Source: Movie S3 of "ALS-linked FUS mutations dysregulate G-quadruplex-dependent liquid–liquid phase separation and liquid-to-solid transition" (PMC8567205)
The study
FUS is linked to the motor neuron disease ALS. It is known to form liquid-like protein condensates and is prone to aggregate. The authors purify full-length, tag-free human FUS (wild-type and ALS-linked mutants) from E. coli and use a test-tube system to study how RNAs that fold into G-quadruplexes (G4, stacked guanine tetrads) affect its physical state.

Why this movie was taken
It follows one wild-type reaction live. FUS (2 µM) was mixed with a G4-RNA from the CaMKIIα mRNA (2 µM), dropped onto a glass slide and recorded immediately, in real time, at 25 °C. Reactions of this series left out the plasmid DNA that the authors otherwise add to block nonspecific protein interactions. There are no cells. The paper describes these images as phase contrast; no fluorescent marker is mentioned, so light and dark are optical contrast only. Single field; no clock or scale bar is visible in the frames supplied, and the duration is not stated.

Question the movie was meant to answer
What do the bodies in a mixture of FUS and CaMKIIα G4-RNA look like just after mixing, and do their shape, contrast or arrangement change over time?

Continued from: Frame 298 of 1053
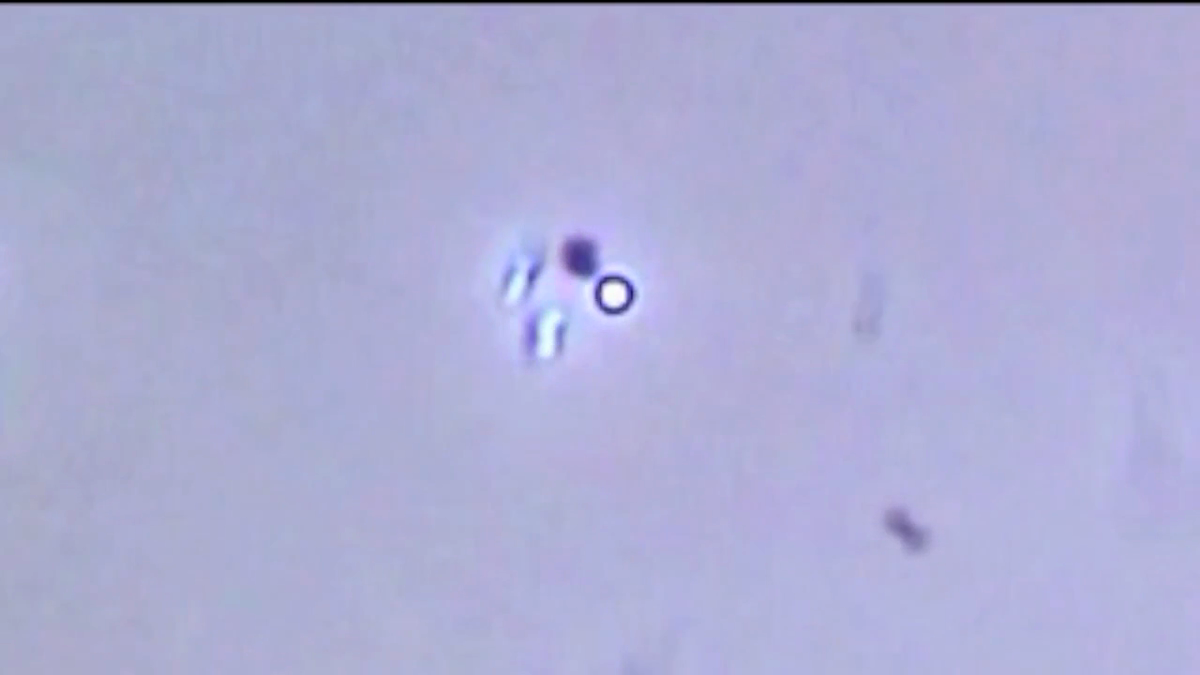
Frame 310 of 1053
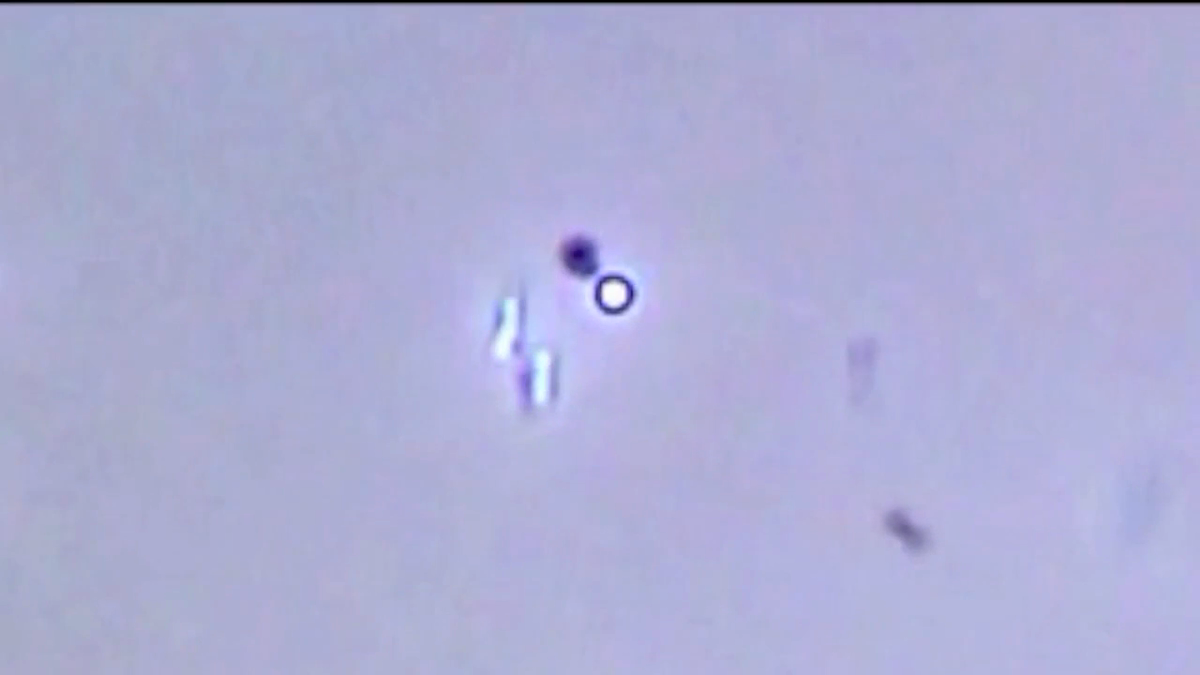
The two drifting FUS–RNA bodies keep their distance as flow carries them past the resting pair. The follower had been gaining, but it now covers nearly the same distance as the leader. Their tips look almost joined mainly because both smears lengthen, so this is not evidence of contact or fusion, and one step cannot show whether they now share a flow layer.

The follower's two streaks resolve into one bright streak with thin dark edges, much like the leader. A bright-cored, dark-rimmed sphere like the large droplet would smear this way, so the doublet suggested earlier is now less likely than a single rounded body nearing focus.

The small resting body recovers the dark centre it had before the bright body crossed it, as the passing halo moves away, so this is not a fresh step in its collapse. Its large neighbour stays bright, round and sharp, and only a narrow gap separates the spread dark body from it. A faint body beyond them moves about a third faster than the pair, as layered flow predicts.

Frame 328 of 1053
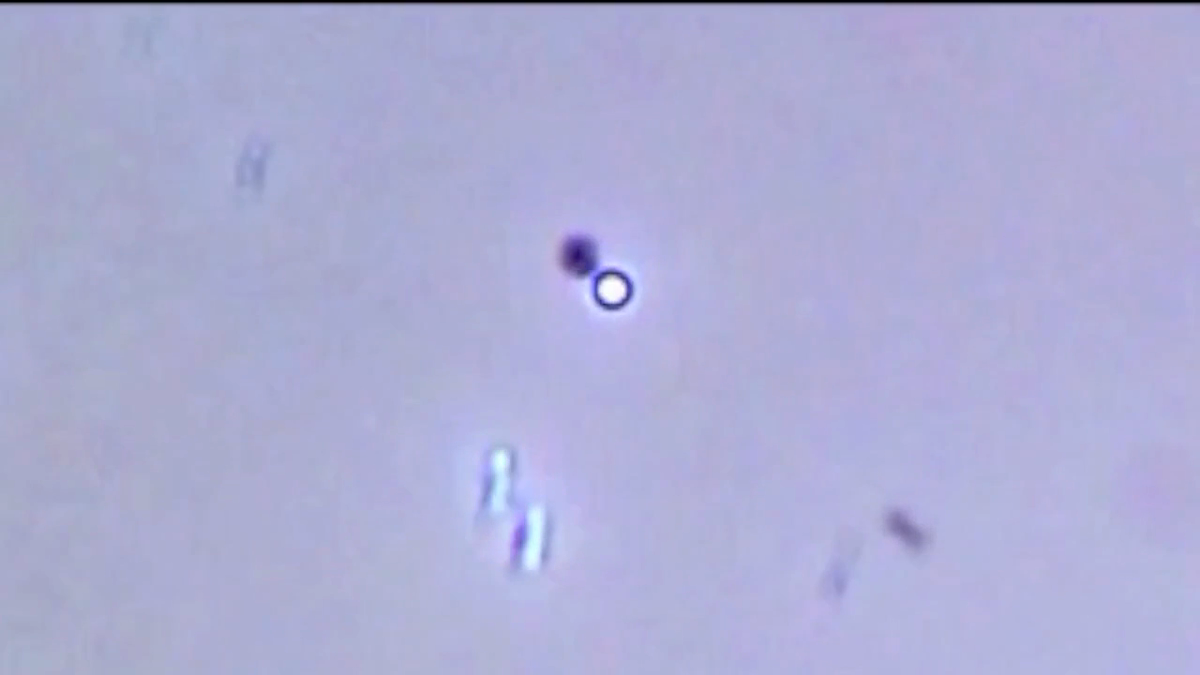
The two drifting FUS–RNA bodies now travel together, their spacing nearly constant across three successive displacements. The follower has stopped gaining, so they probably share a flow layer or are coupled by the fluid between them. A sticky link is possible, but the streaks stay separate and neither merges nor rounds up. The follower briefly becomes one solid bright streak, then turns dim and pinched, while the leader's streak also kinks and straightens. Such quick reversals fit changing height, tilt or motion during exposure better than altered composition. They also weaken the single-sphere reading of the last note, leaving a small doublet possible.

At the end, the large resting droplet shifts by about a tenth of its width toward its dark neighbour, while that neighbour and the dark rod stay put. If this holds, the large droplet is only loosely attached to the glass. The gap narrows, but both outlines remain round. A faint body, about a quarter faster than the pair, passes the rod without sticking, and others enter upstream.

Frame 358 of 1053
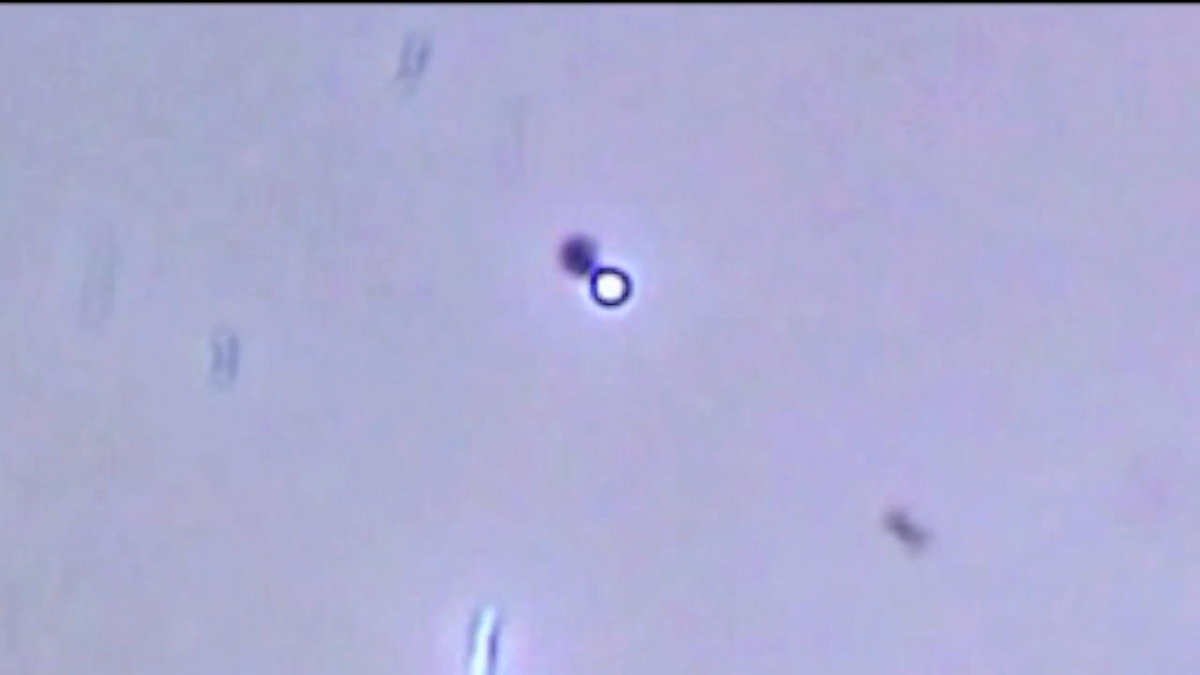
The large FUS–RNA droplet is drawn against its collapsed neighbour and begins to deform where they meet. Its earlier shift persists and extends by another tenth of its width in the same direction, while the dark body and the rod stay in place. The gap between them closes; the large droplet's outline then comes to a blunt corner pointing at the neighbour, and its rim thickens on that side. Its core is still bright. The distortion appears exactly at the contact and only once the gap has gone, so real adhesion is more likely than mere overlap at different heights. A still-deformable droplet wetting a stiffer body would behave this way, and a bridge of condensed material could also pull it in. The shift runs largely against the flow, so drag does not explain it.

The contact draws in only the large droplet; the collapsed body neither rounds up nor moves to meet it, as expected if it is already solid-like.

The drifting pair leaves still unmerged: the follower keeps a steady pace as the leader exits first. Faint, blurred assemblies continue to arrive from upstream.

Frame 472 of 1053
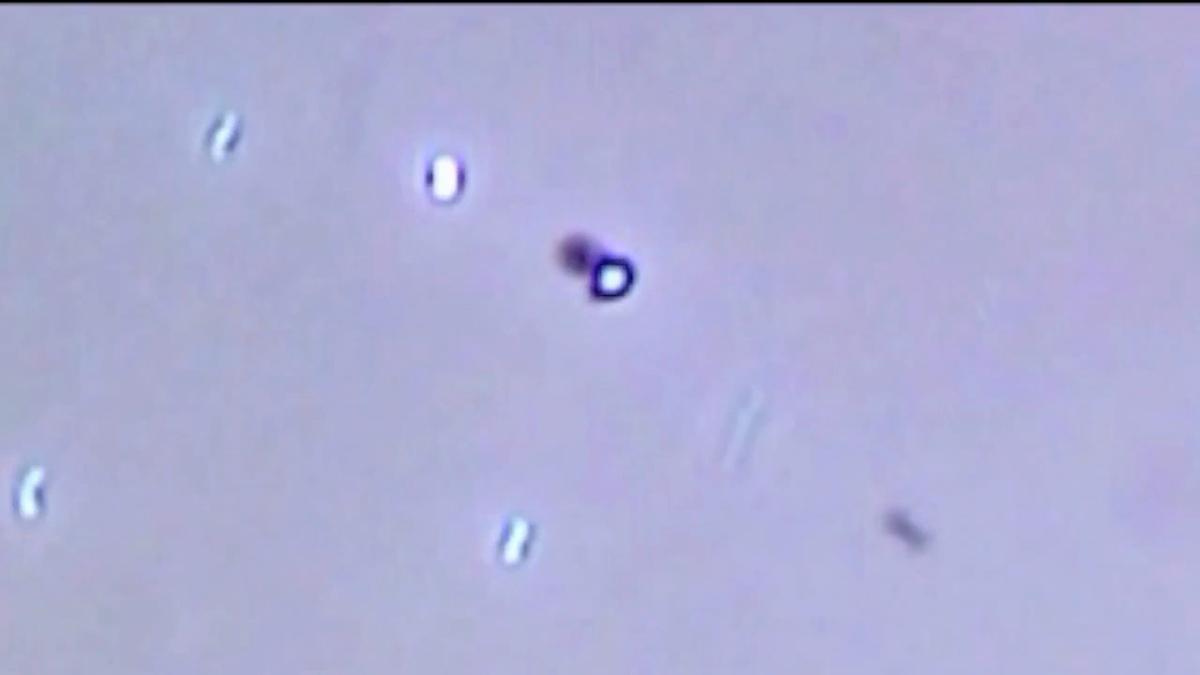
The large FUS–RNA droplet has started to collapse in turn, after meeting its collapsed neighbour. It moves a further fifth of its width against the flow, mostly early, and then stops. Once it is pressed against the dark body, its rim thickens first on the contact side and then all round, its bright core shrinks by about a quarter, and its outline becomes square-cornered. Dark material fills the notch between the two, and by the end a small nub shows at the large droplet's free edge. The same loss of core followed the small droplet's landing, so the two have changed one after the other. The large one stayed bright for a long time on the glass and changed only after this contact, so the solid-like neighbour may have triggered it; the order alone does not prove that. The pair does not round up into one body, as two liquid droplets should.

A bright assembly crosses the small body without lasting slowing and continues downstream, again suggesting a different height rather than capture. More sharp assemblies arrive from upstream; the slowest, a large bright-cored one, looks nearly round, so bright spheres are still being supplied while the attached ones convert.

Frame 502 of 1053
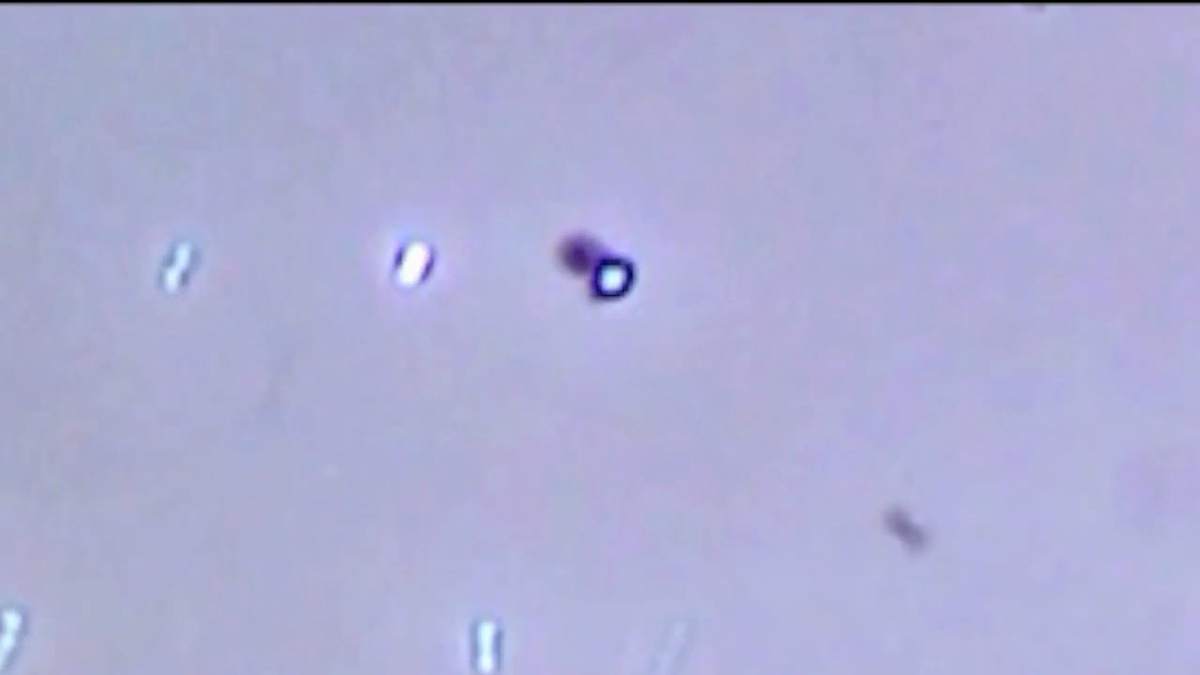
The large FUS–RNA droplet keeps collapsing even though it has stopped moving. Its bright core shrinks by about another tenth and dims slightly, while the thick dark rim closes inward and stays angular. Nothing reverses, so tilt or a passing height change is now a poor explanation. The dark bridge to the neighbour persists and the nub on the free edge remains. The pair is becoming one irregular cluster without rounding up, which suits stiffening during contact.

The drifting assemblies still move at different speeds. The large bright-cored body is slowest; the small one behind it covers about half as much again and draws level alongside, well separated, while a faint one moves roughly two and a half times as far. Condensates are usually denser than their surroundings, so the large body may have settled toward the slower fluid near the glass. Similar pinches in several unconnected streaks suggest motion during exposure, weakening the earlier case for a doublet. These free bodies keep bright cores, unlike the attached ones.

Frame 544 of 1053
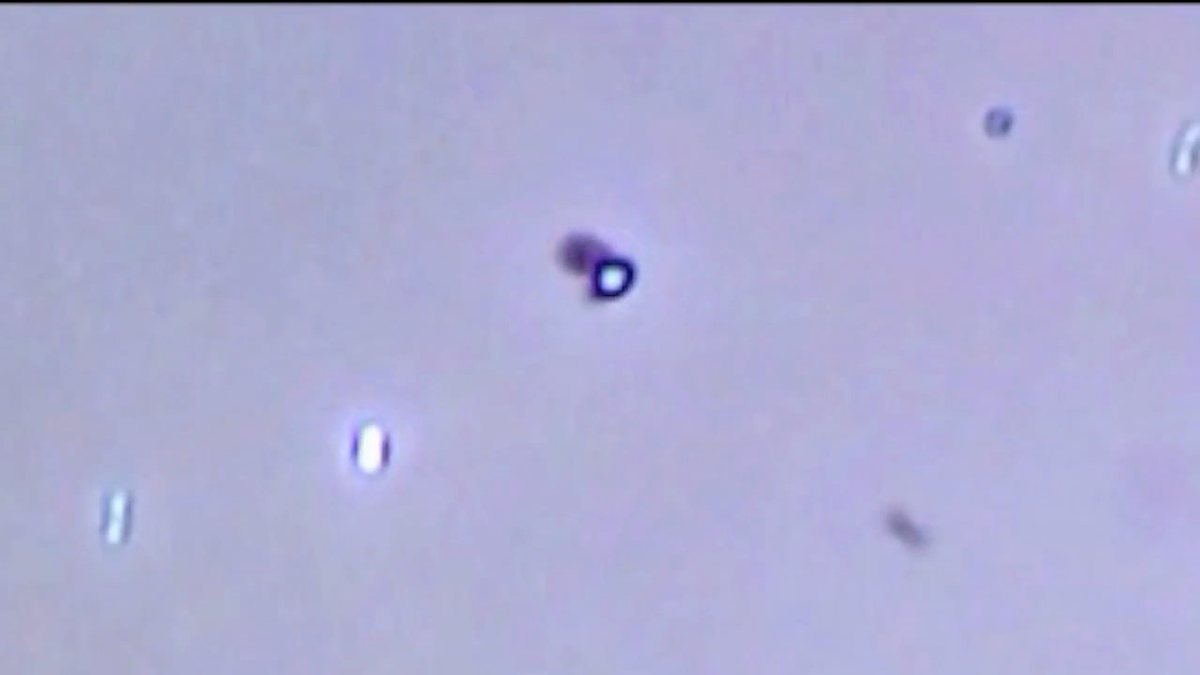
The collapse of the large FUS–RNA droplet continues without a pause: its core loses about another eighth of its area and dims, and dark material fills more of the notch beside its neighbour. The two remain an angular cluster and do not round up, as expected if the joined material is too stiff to flow.

The drifting assemblies show a wider range of speeds, and the slowest newcomer is small and round. It enters upstream with a dull core and thin rim, covering only about three quarters of the large bright body's distance over the same time. Because it barely smears, its roundness is probably real, further support for roughly spherical bodies. It also shows that slow travel does not require large size: distance from the glass is the likelier control, so slowness alone is weak evidence that the large body settled because of its mass. Its dullness is probably defocus, and should not be confused with the resting bodies' darkening, which built up steadily after attachment.

The small bright body is now about a third faster than the large one and pulls ahead without contact.

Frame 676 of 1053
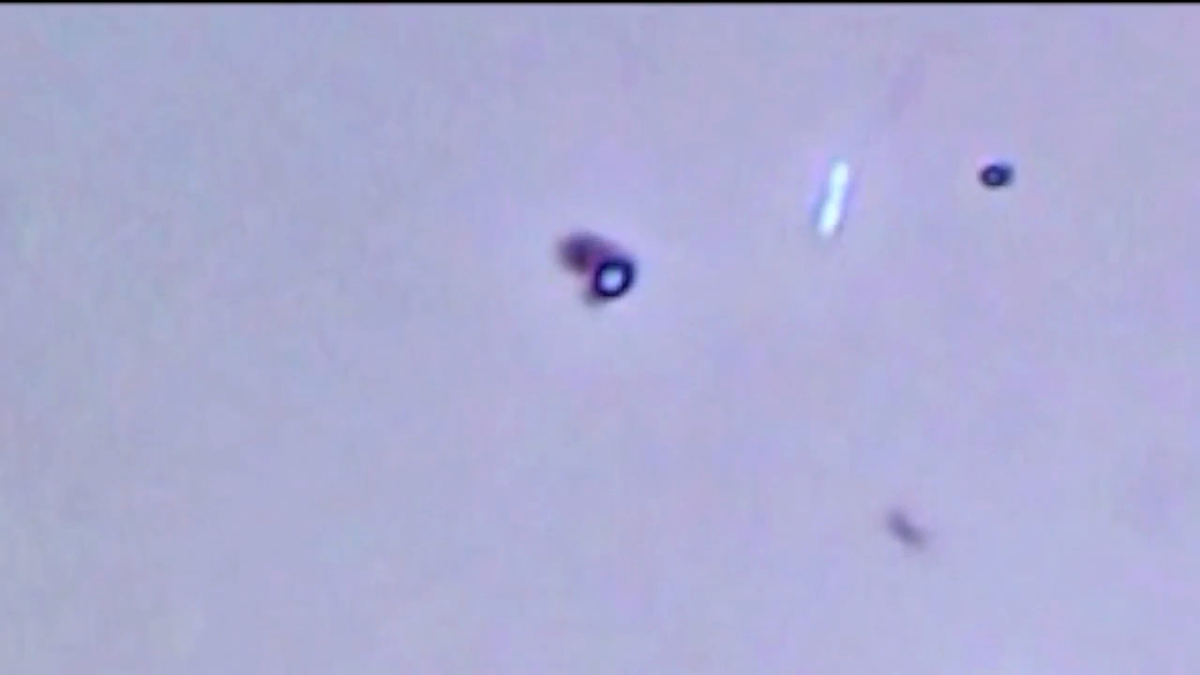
A second FUS–RNA droplet lands on bare glass and begins the same collapse. The small round newcomer slows, then stays put while other bodies keep moving, so local adhesion explains this better than a halt in flow. As it settles it comes into focus as a crisp ring with a bright core, showing that it arrived as a sphere. The core then shrinks steadily until only a speck is left, and the outline grows by about a quarter, mostly to one side. No other body is visible beside it, so contact with an aggregate is not required; the glass itself probably suffices. Flattening on the surface and hardening could both contribute.

The large droplet in the central cluster loses about half of its remaining core area, and the core dims almost to the brightness of the surrounding solution. The joined bodies show no sign of rounding up.

The large bright body leaves after recovering its pace, so it was not settling as suggested earlier. Other assemblies pass without joining and keep their bright streaks, so only attached bodies are seen to darken.

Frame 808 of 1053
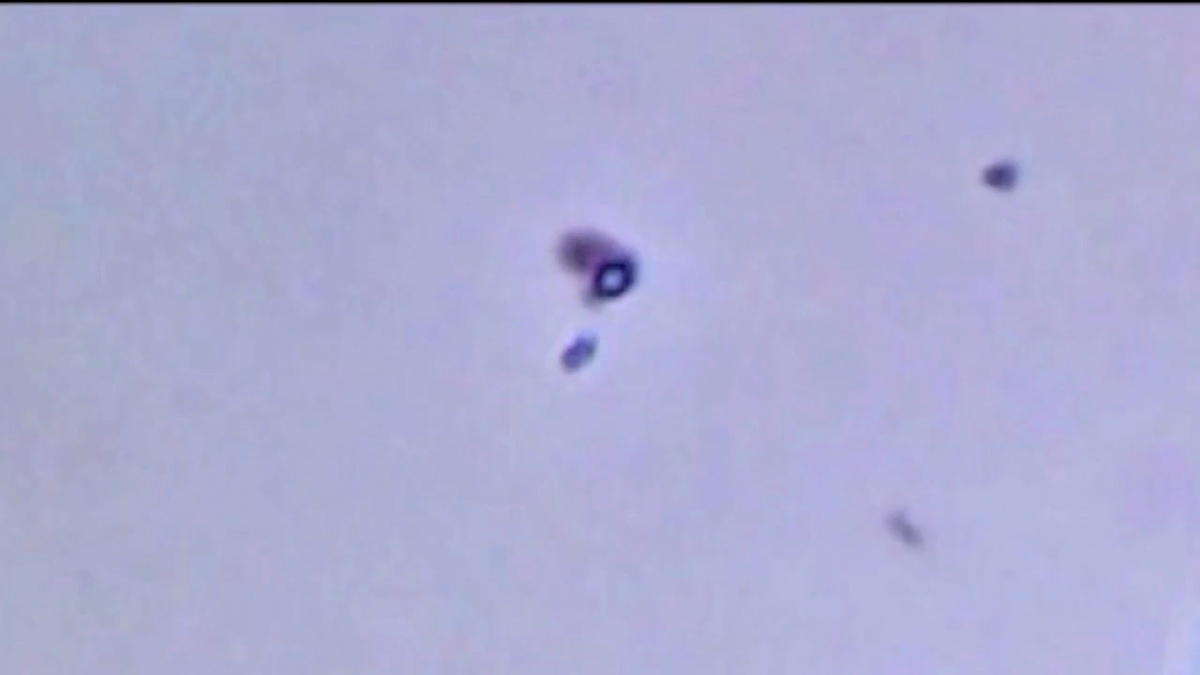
The second attached FUS–RNA body completes its collapse: its last bright speck closes early in the interval, leaving a dark, sideways-spread body that stays that way. The large droplet follows more slowly. Its core falls from just brighter than the surrounding solution to clearly darker, while its thick rim draws in a little, and the cluster still shows no rounding into one body. Larger size may explain the slower change, though its contact history also differs.

A dark body drifts from upstream onto the large droplet, clears it and continues downstream. Around the crossing its pace falls by about a third while the distant faint bodies barely slow, and it changes from a blurred smear to a compact, darker body. It probably sank toward the focal plane and slower fluid near the glass. A brief drag or weak contact is also possible, but any attraction did not hold it. The droplet's core flashes bright during the overlap, then falls back onto its earlier dimming course, so the flash was combined optics and the encounter neither fed the cluster nor reset its collapse.

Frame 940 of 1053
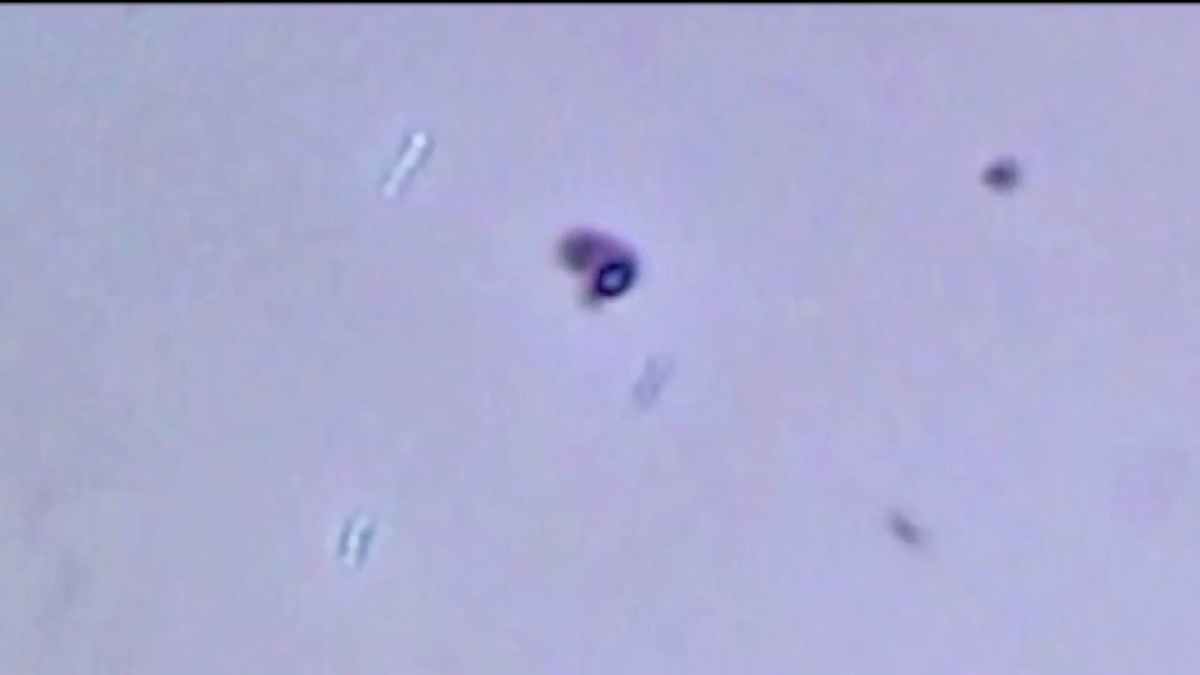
The central FUS–RNA cluster goes on collapsing. The large droplet's core is now well below the brightness of the surrounding solution and keeps darkening; it looks oval inside a rim that stays thick and dark. The neighbour lies broad against it, and the small lobe on the other side persists. No body is seen to join, so the slight broadening of the cluster is better explained by its own material spreading than by captured assemblies. The absence of rounding again favours a solid-like contact.

The body that crossed the large droplet now speeds up, which weakens the sticky-contact reading. Its pace roughly doubles at one point, then settles at nearly half above its starting value, while a bright body overtakes it at a steadier speed. Acceleration several droplet widths away fits a body moving through fluid layers better than release from adhesion. It turns from dark to pale and back to dark at much the same size, so in this free body height or tilt probably sets contrast. Unlike the attached bodies, it changes both ways.

Later, several bodies move slowly and then quicken, so the flow itself varies. The second attached body and the rod stay fixed.

